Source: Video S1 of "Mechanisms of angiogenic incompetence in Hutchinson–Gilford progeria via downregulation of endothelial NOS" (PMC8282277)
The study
The authors differentiate human iPSCs from a progeria patient (HGPS, LMNA c.1824C>T, which produces progerin) and from his unaffected father into endothelial cells (iPSC-ECs), and compare their angiogenic behaviour in culture.

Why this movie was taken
It is one of two live recordings accompanying a time course of normal and HGPS iPSC-ECs seeded on Matrigel, a standard angiogenesis assay. The file's caption does not say which cells are shown; normal (father) cells are likely from the order, but this is unsure. Single panel, greyscale transmitted light, no fluorescent marker described. The methods give 10,000 cells per well of a 96-well plate, a 10× objective on a spinning-disk system, and 37°C with 5% CO2. The red clock runs from 0 to about 16 h over 193 frames (about 5 min per frame, calculated). Axis arrows at lower left mark 70 µm.

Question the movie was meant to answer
How do the shape and arrangement of the seeded cells change over the hours on Matrigel, and how lasting is any arrangement they adopt?

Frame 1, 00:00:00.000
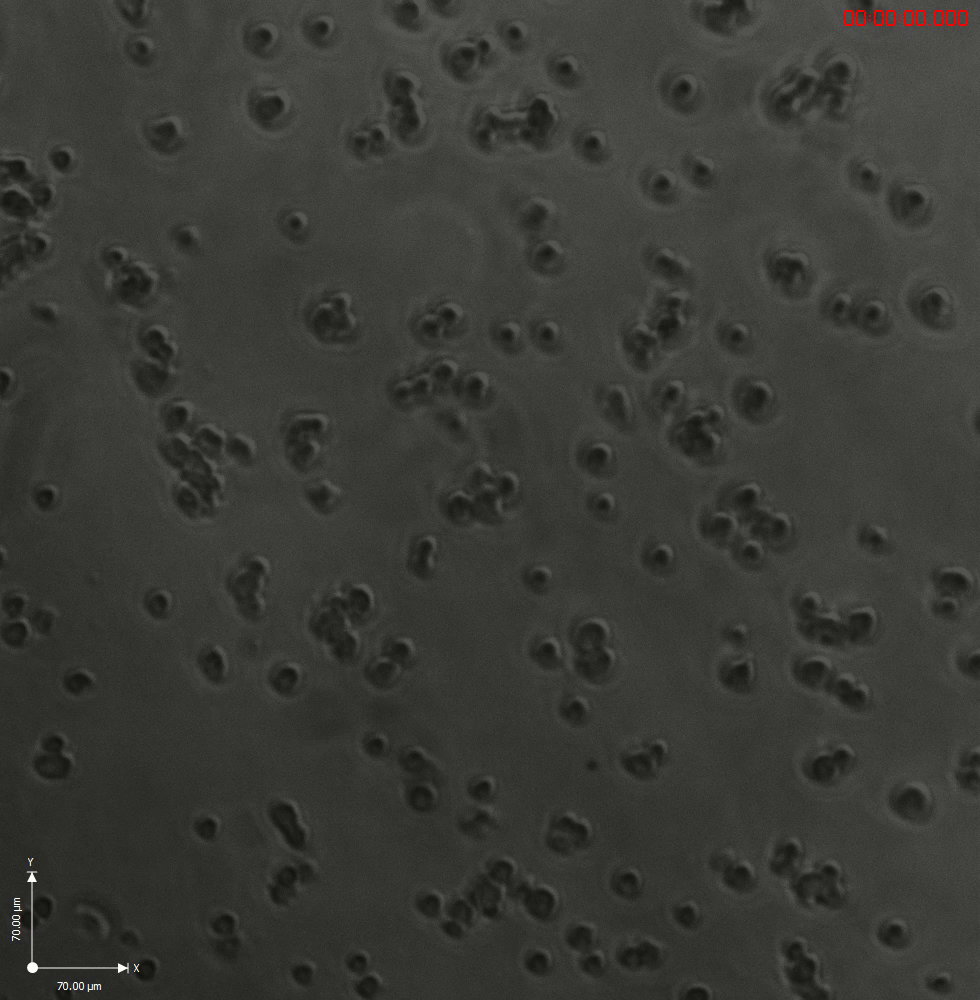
These are endothelial cells made from human iPSCs, probably the unaffected father's, newly seeded on Matrigel, a soft basement-membrane gel rich in laminin and collagen IV. In other work, endothelial cells on this gel bind it through integrins, push out actin-driven protrusions, and pull on it with actomyosin. The strained matrix and secreted cues are thought to guide cells toward one another, and VE-cadherin junctions then join them into cords that enclose cell-free meshes. Such networks usually last hours to a day before traction and weakening adhesion pull them into clumps. The assay therefore tests adhesion, motility, contractility and cell–cell contact together, with little need for division, and these are functions that progerin, by altering the nuclear lamina, might disturb.

At time zero the cells have not yet engaged the gel mechanically. Nearly all are still round, roughly 20 µm across, with no clear protrusions, as expected of cells just detached and settled. They lie scattered as singles, pairs and clumps of up to about ten. The clumps probably reflect incomplete dissociation or chance contact during settling, since no cords link them. Wide gaps of bare gel remain between neighbours, which the cells would have to bridge by extending or migrating.

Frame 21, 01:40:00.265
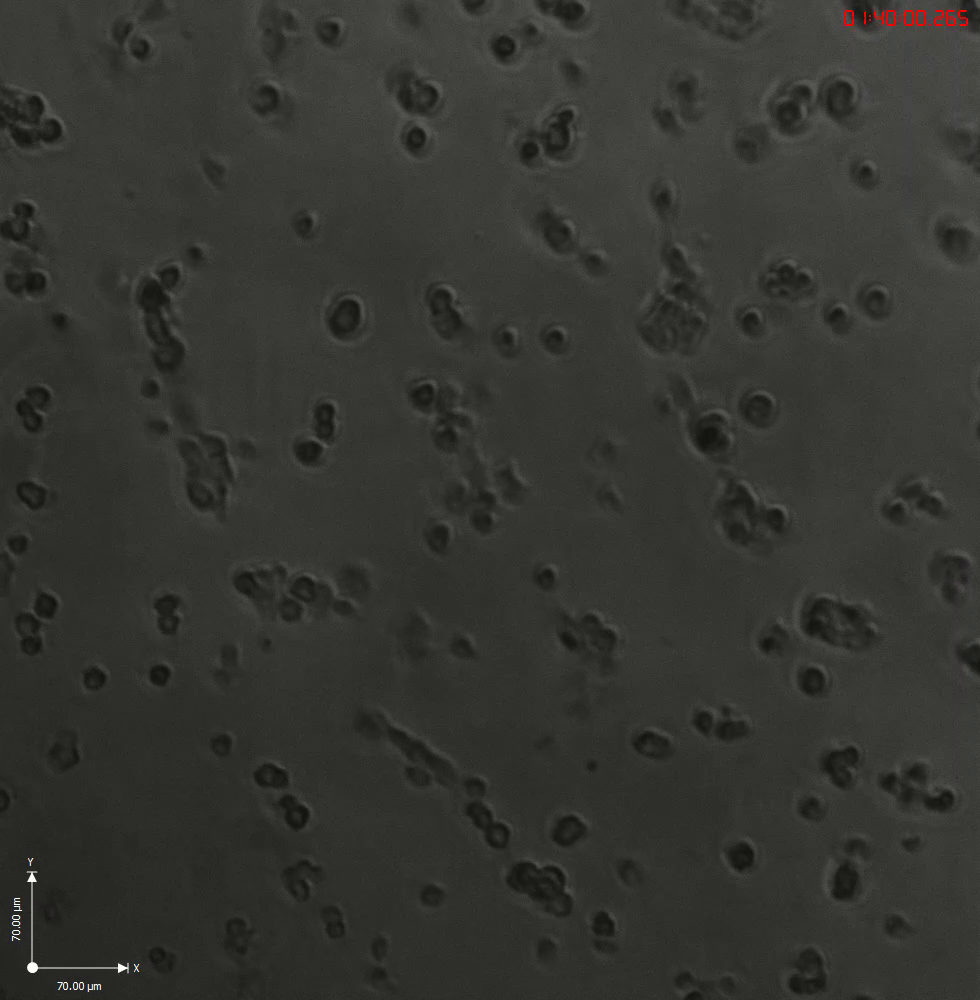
The endothelial cells are starting to engage the gel and each other, though unevenly. Existing clumps lead: the one right of centre gathers neighbours, then by about 90 min has become a broad patch, roughly 45 µm wide, with blurred cell borders, as if its cells were adhering and spreading together. Another clump has tightened into one smooth-edged body, probably through cadherin adhesion and cortical tension.

Below centre, cells that first lengthened now form a straight strand about 80 µm long, with rounder cells lined up beyond one end. This looks like an early cord, and its alignment would fit cells sensing strain in the matrix, although no gel deformation is visible. Many single cells remain round, so contact with neighbours may favour spreading. The larger early shifts may include settling or drift as well as crawling. Gaps between groups stay open, and no closed mesh exists yet.

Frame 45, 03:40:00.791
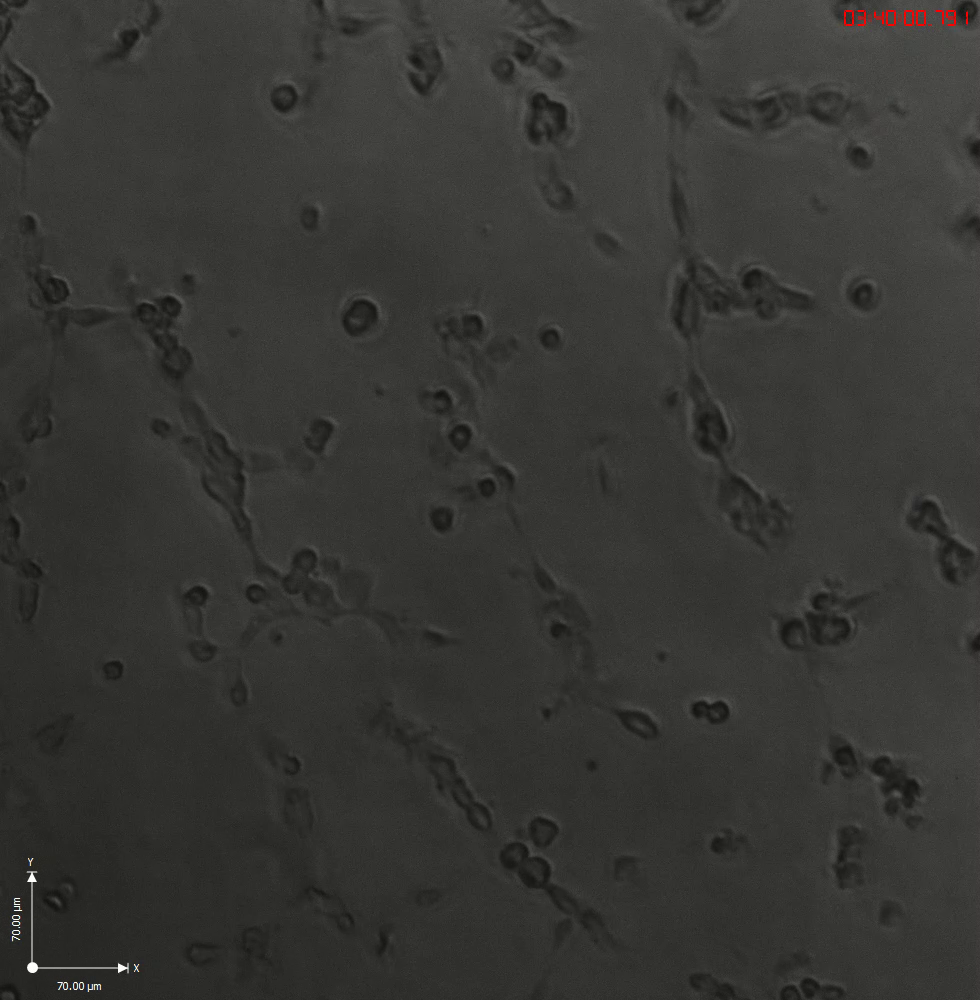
The endothelial cells have switched from local clumping to building cords, and the clumps now serve as nodes. Most links appear after about 2 h 40 min, suggesting that cells first needed time to adhere and polarise. Right of centre, the broad patch does not keep spreading: it narrows into a spindle, while the cell above it stretches thin, a neighbouring clump fuses in from the side, and a fine process bridges to the cells below. Elongation along the line of these contacts fits actomyosin tension carried through new junctions, probably VE-cadherin, and into the gel.

On the left, separate groups have joined into a branched cord several hundred micrometres long, with tapered cells reaching out from its lower node. The strand below centre has persisted and nearly links with cells beyond its end. Some isolated cells remain round, consistent with contact promoting elongation, though they may simply be less viable. Branches now exist, but I see no clearly closed mesh.

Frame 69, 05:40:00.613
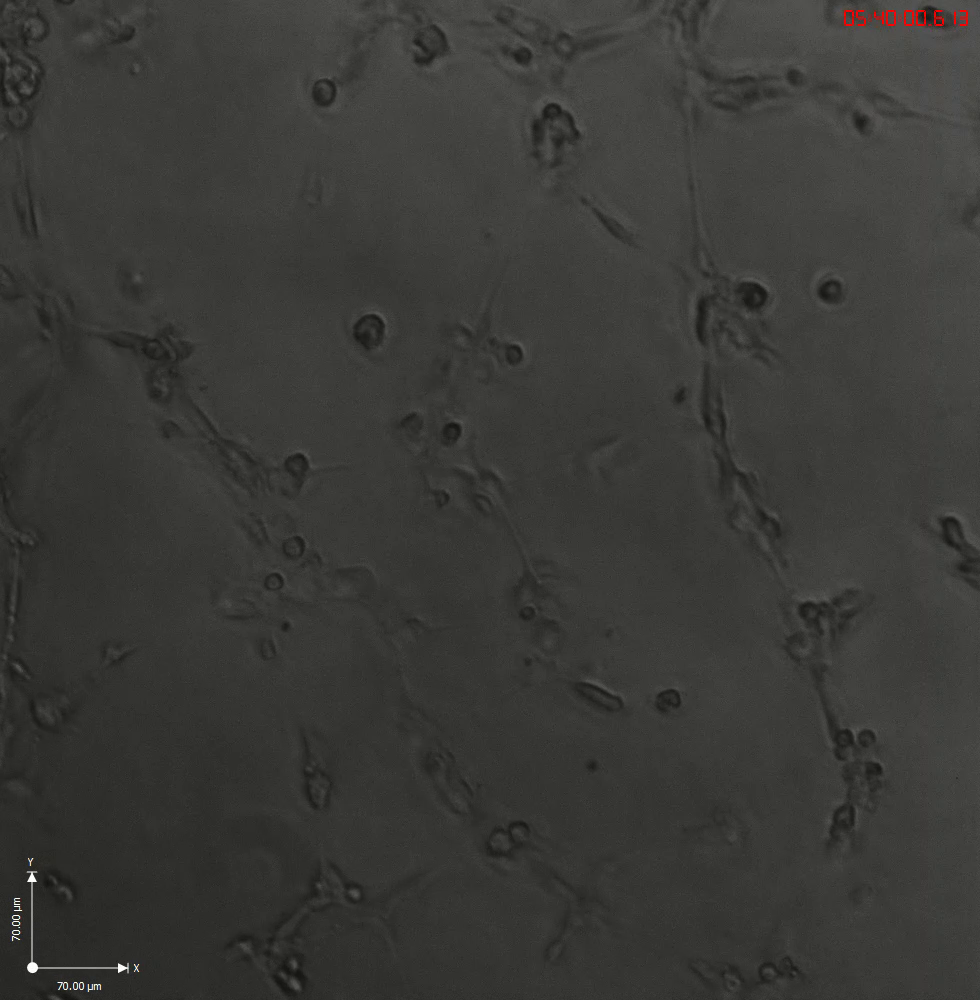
The endothelial cells are now joining separate cords into a longer network while tension redistributes cells along it. On the right, the spindle chain reaches the clump below it and then the cells beyond, making a nearly continuous cord about 420 µm long below the node. The node's side clump draws in toward it, and one cell there rounds up late, perhaps losing adhesion. Above the node, the link thins to a thread, as if its cell body moved away under tension; a nearby oval cell becomes a spindle and extends a fine process toward that node.

On the left, the faint link between the branched cord's lower node and the strand below centre, just visible at the start of this interval, becomes a definite process, though many cells there look fainter, from flattening or a focus shift. Another strand descending from that node forms, then parts after about 4 h 45 min, leaving a tapered cell. Links are therefore provisional, probably surviving only where adhesion balances traction. Several isolated cells stay round, and no mesh is clearly closed.

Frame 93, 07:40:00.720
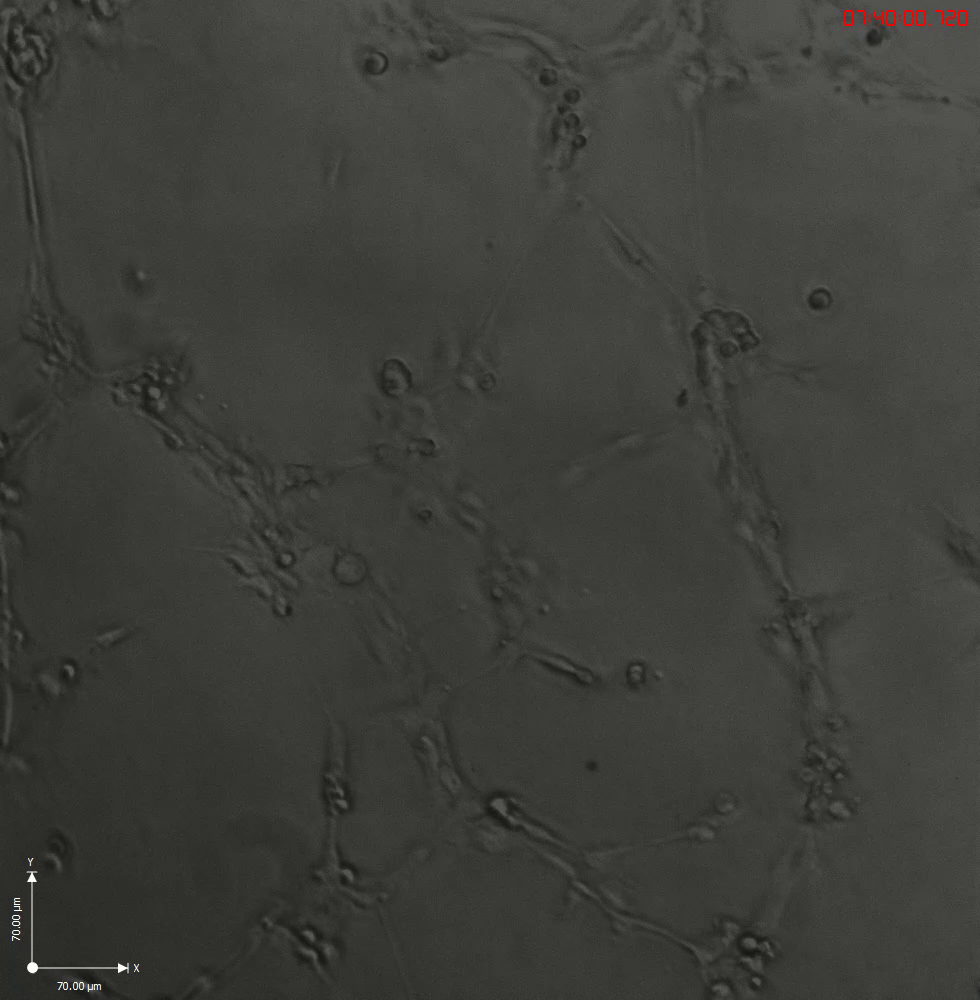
The endothelial cells are shifting from separate cords to a connected network. Below centre, the paired round cells become a taut node, and cells beyond them extend along one axis until, by about 7 h, a cord of roughly 200 µm reaches the lower clump. That clump then connects faintly to the right cord's lower end. A spindle bridges the right node to the clump above it. A cell on the left branched cord sends out a process that reaches the central cells by about 6 h 40 min, and thin threads link those central cells toward the upper clump and the lower cord. A large mesh is therefore nearly enclosed, although several sides are too faint to call closed.

The linked cells are also compacting. The central thread shortens as its cells gather, probably by actomyosin pulling through junctions. A pale, flat cell in the gap elongates and touches the right cord by about 7 h, as if following strain or cues. The late-rounded cell is drawn into the right node, so it had not detached; its lobed outline could be clustering or blebbing. Several unlinked cells remain round.

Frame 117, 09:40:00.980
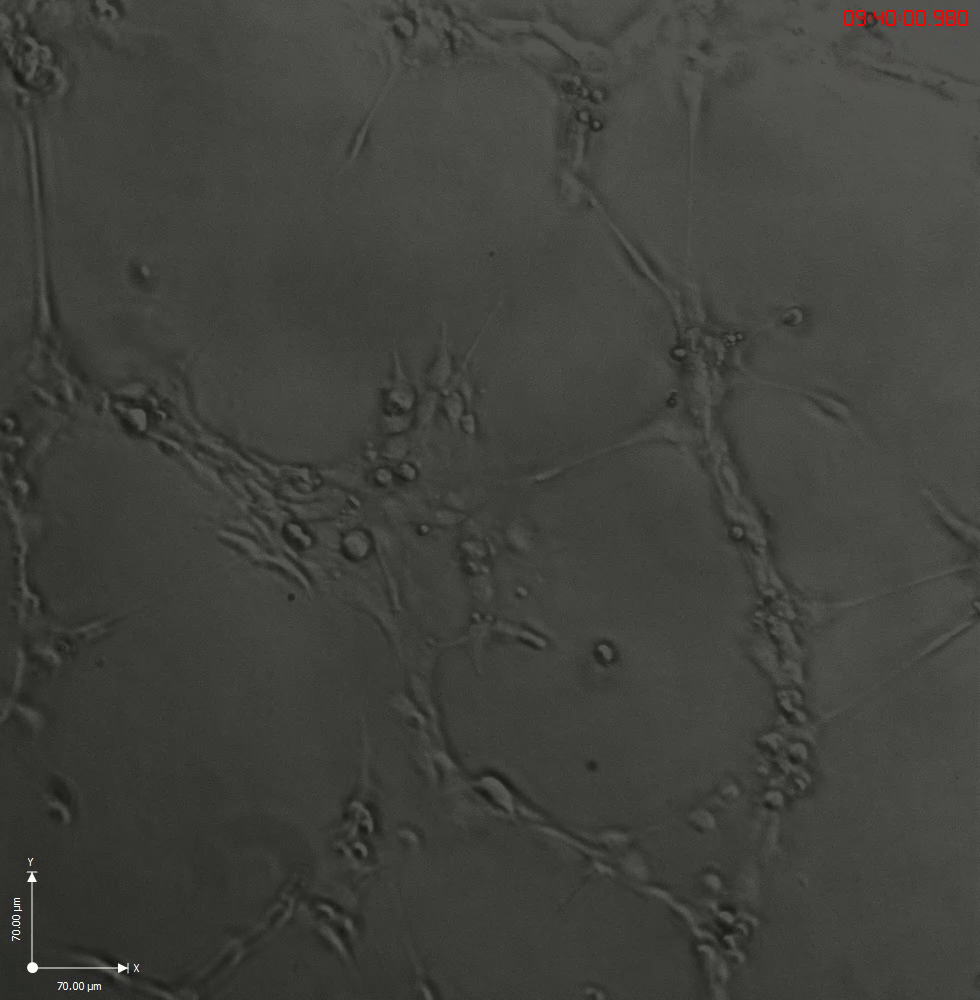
The endothelial cells are now dividing the large mesh and tightening its sides. The pale cell in the gap anchors broadly on the right cord, then draws out toward the central cells, becoming by about 9 h 20 min a thin, straight thread whose faint tip approaches them. Other cells join late: a spindle near the top attaches to the upper cord, a round cell edges toward the right node, and taut processes from neighbours outside the field reach the right cord.

That cord bows inward by about 20 µm and its lower clump packs closer, while the central cells gather toward the left cord. The spindle at their edge retracts its free tip by about 45 µm, and a round, apparently unlinked cell beyond it follows by roughly 28 µm along nearly the same line, whereas another far to the left moves only a few micrometres, so field-wide drift is unlikely. The round cell could be carried by gel the others are pulling, as beads in Matrigel are beneath assembling networks (PMC6327038), pulled by a process too fine to see, or crawling; nothing here marks the gel. Some links fail: the thread to the upper clump shrinks to spikes, and a side branch of the lower cord fades as its cells round. The main cords persist.

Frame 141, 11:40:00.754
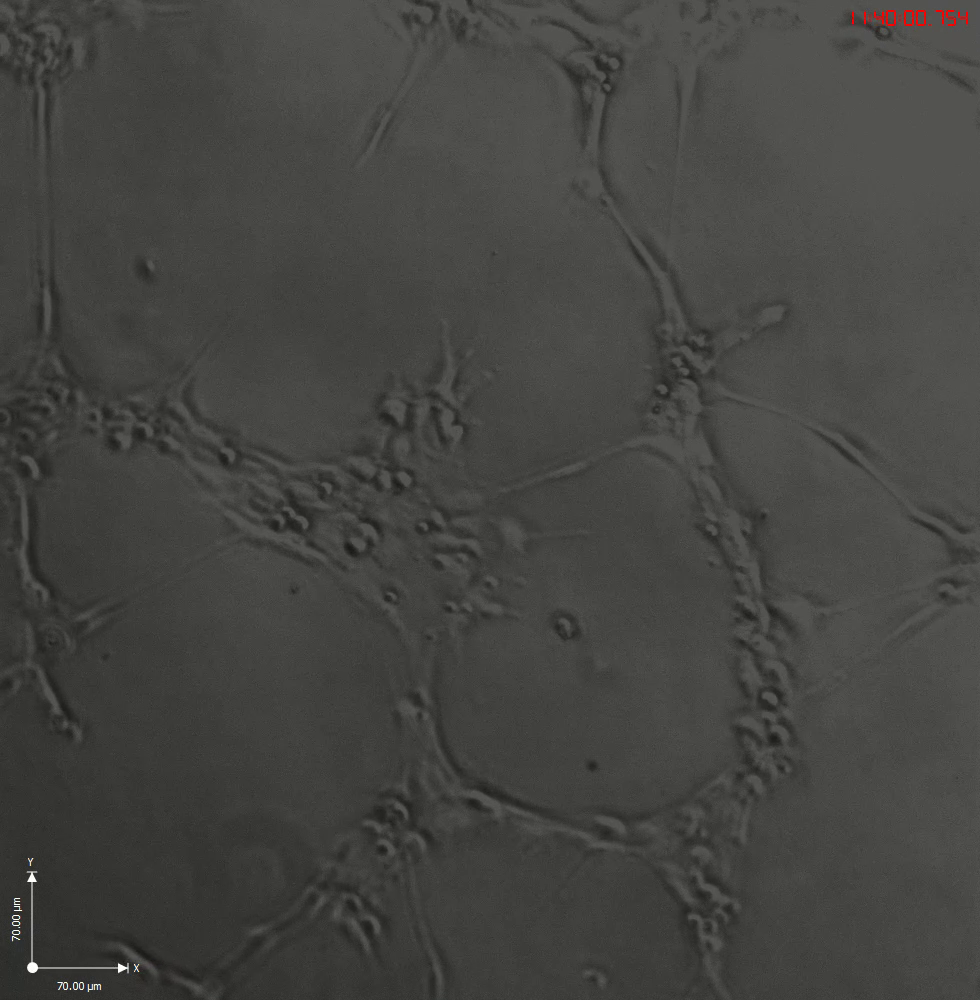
The endothelial cells now close the lower compartment of the large mesh. The dividing thread, drawn out of the pale cell, meets the central cells by about 10 h 20 min and becomes the compartment's upper side. The lower cord merges with the right cord's clumps through a broad, webbed junction, while the clump below and to the left fuses into its other end, making a new branch point. The spindle right of the main node lengthens into a continuous cord to cells at the field edge. On the left, a tapered cell on the edge strand sends a thin straight thread across bare gel, reaching the left cord soon after 10 h, and a pale central cell pushes a process about 50 µm toward the right cord. Endothelial cells can therefore still bridge wide gaps by protrusion at this late stage.

Recruitment continues: the round cell beside the right node elongates into a stalk attached to it, so being round late did not mean it was dead. The right cord moves inward by roughly 25 µm, and the unattached round cell shifts about 35 µm toward the central group, while the far-left one moves only a few micrometres. Local pulling, through the gel or an unseen process, fits this better than drift, though crawling is possible. The left cord gathers more round bodies, from crowding or perhaps blebbing, but the main cords hold.

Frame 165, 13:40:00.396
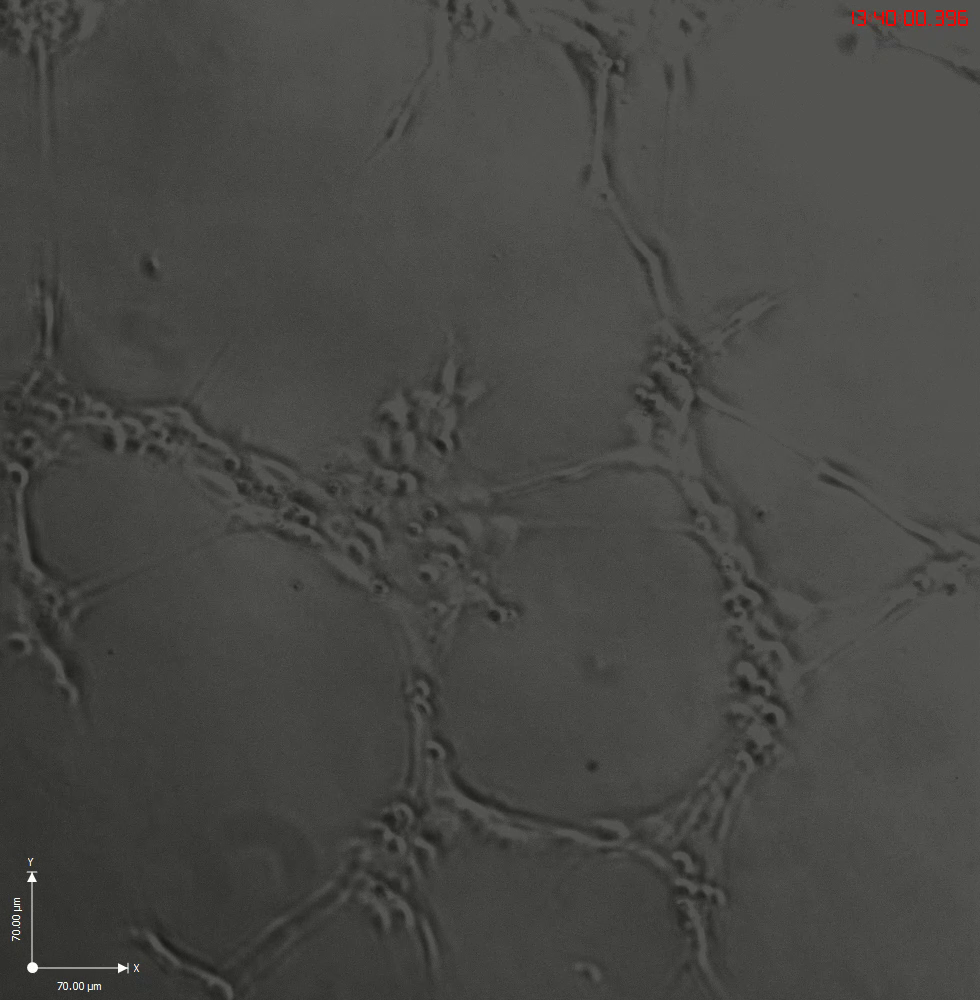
The endothelial cells keep the closed mesh but make it tauter, while several outer links weaken. Inside it, the central cells reach a fine process to the last round cell, linking by about 12 h 40 min. That cell then moves inward faster, about 30 µm in the next hour versus 20 µm before, ending against the group, probably because it is being reeled in.

The pale central cell's process and a short one from the right cord become one continuous line, giving the mesh a second cross-thread. The webbed lower-right corner opens into parallel strands and the left side straightens, fitting tension carried along aligned cells. Outside, the far-left vertical strand and the link to the right field edge each thin to faint threads as cell bulk gathers toward their ends, probably because tension there now exceeds what sparsely populated links can hold. Yet the thin thread between the edge strand and the left cord, and the one forming the mesh's upper side, both survive, so thinness alone does not decide which links fail; load and anchorage may matter too. The multicellular cords persist.

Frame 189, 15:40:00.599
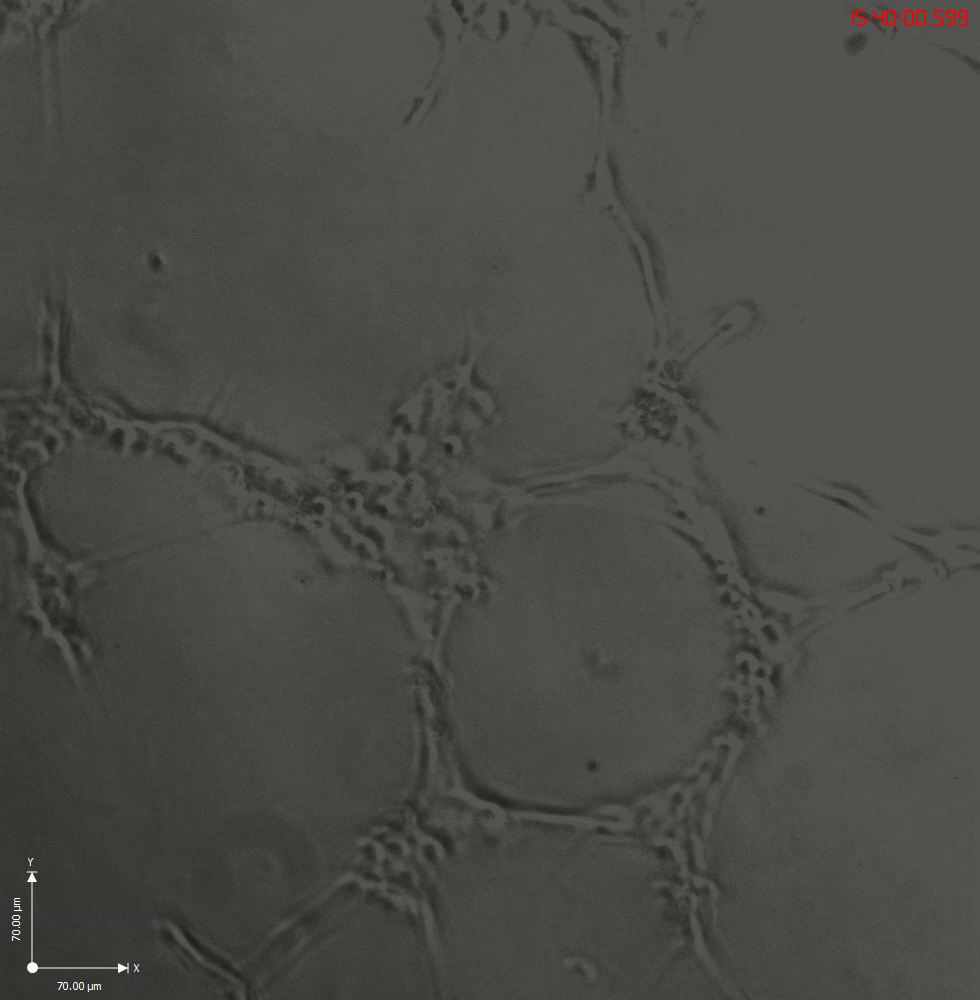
The endothelial cells hold the closed mesh but consolidate it, concentrating cells at nodes while some sparse links fail and others thicken. The central group draws in the recently reeled-in cell, and two processes below it merge into a webbed neck. Beaded cells on the left side become less distinct within the strand, and the splayed lower-right strands pack together. The thread that closed the mesh broadens into a double strand, as if another cell or process had been laid along it, and the second cross-thread bows up toward it. The mesh becomes smaller and rounder, as expected if tension smooths its corners.

At the right node, cells compact into a granular, mulberry-like clump, from tight packing, blebbing or early death, which unlabelled images cannot separate; a pale bridge still joins it to the cord below. Its thread to the field edge disappears and the outer spindle remains beyond a gap, while its side branch shortens from about 75 to 55 µm and ends bluntly. Lower on that cord, however, the webbed link to the same outer cells becomes more distinct. So at nearly 16 h the network is being pruned, reinforced and coarsened, with no general collapse yet.

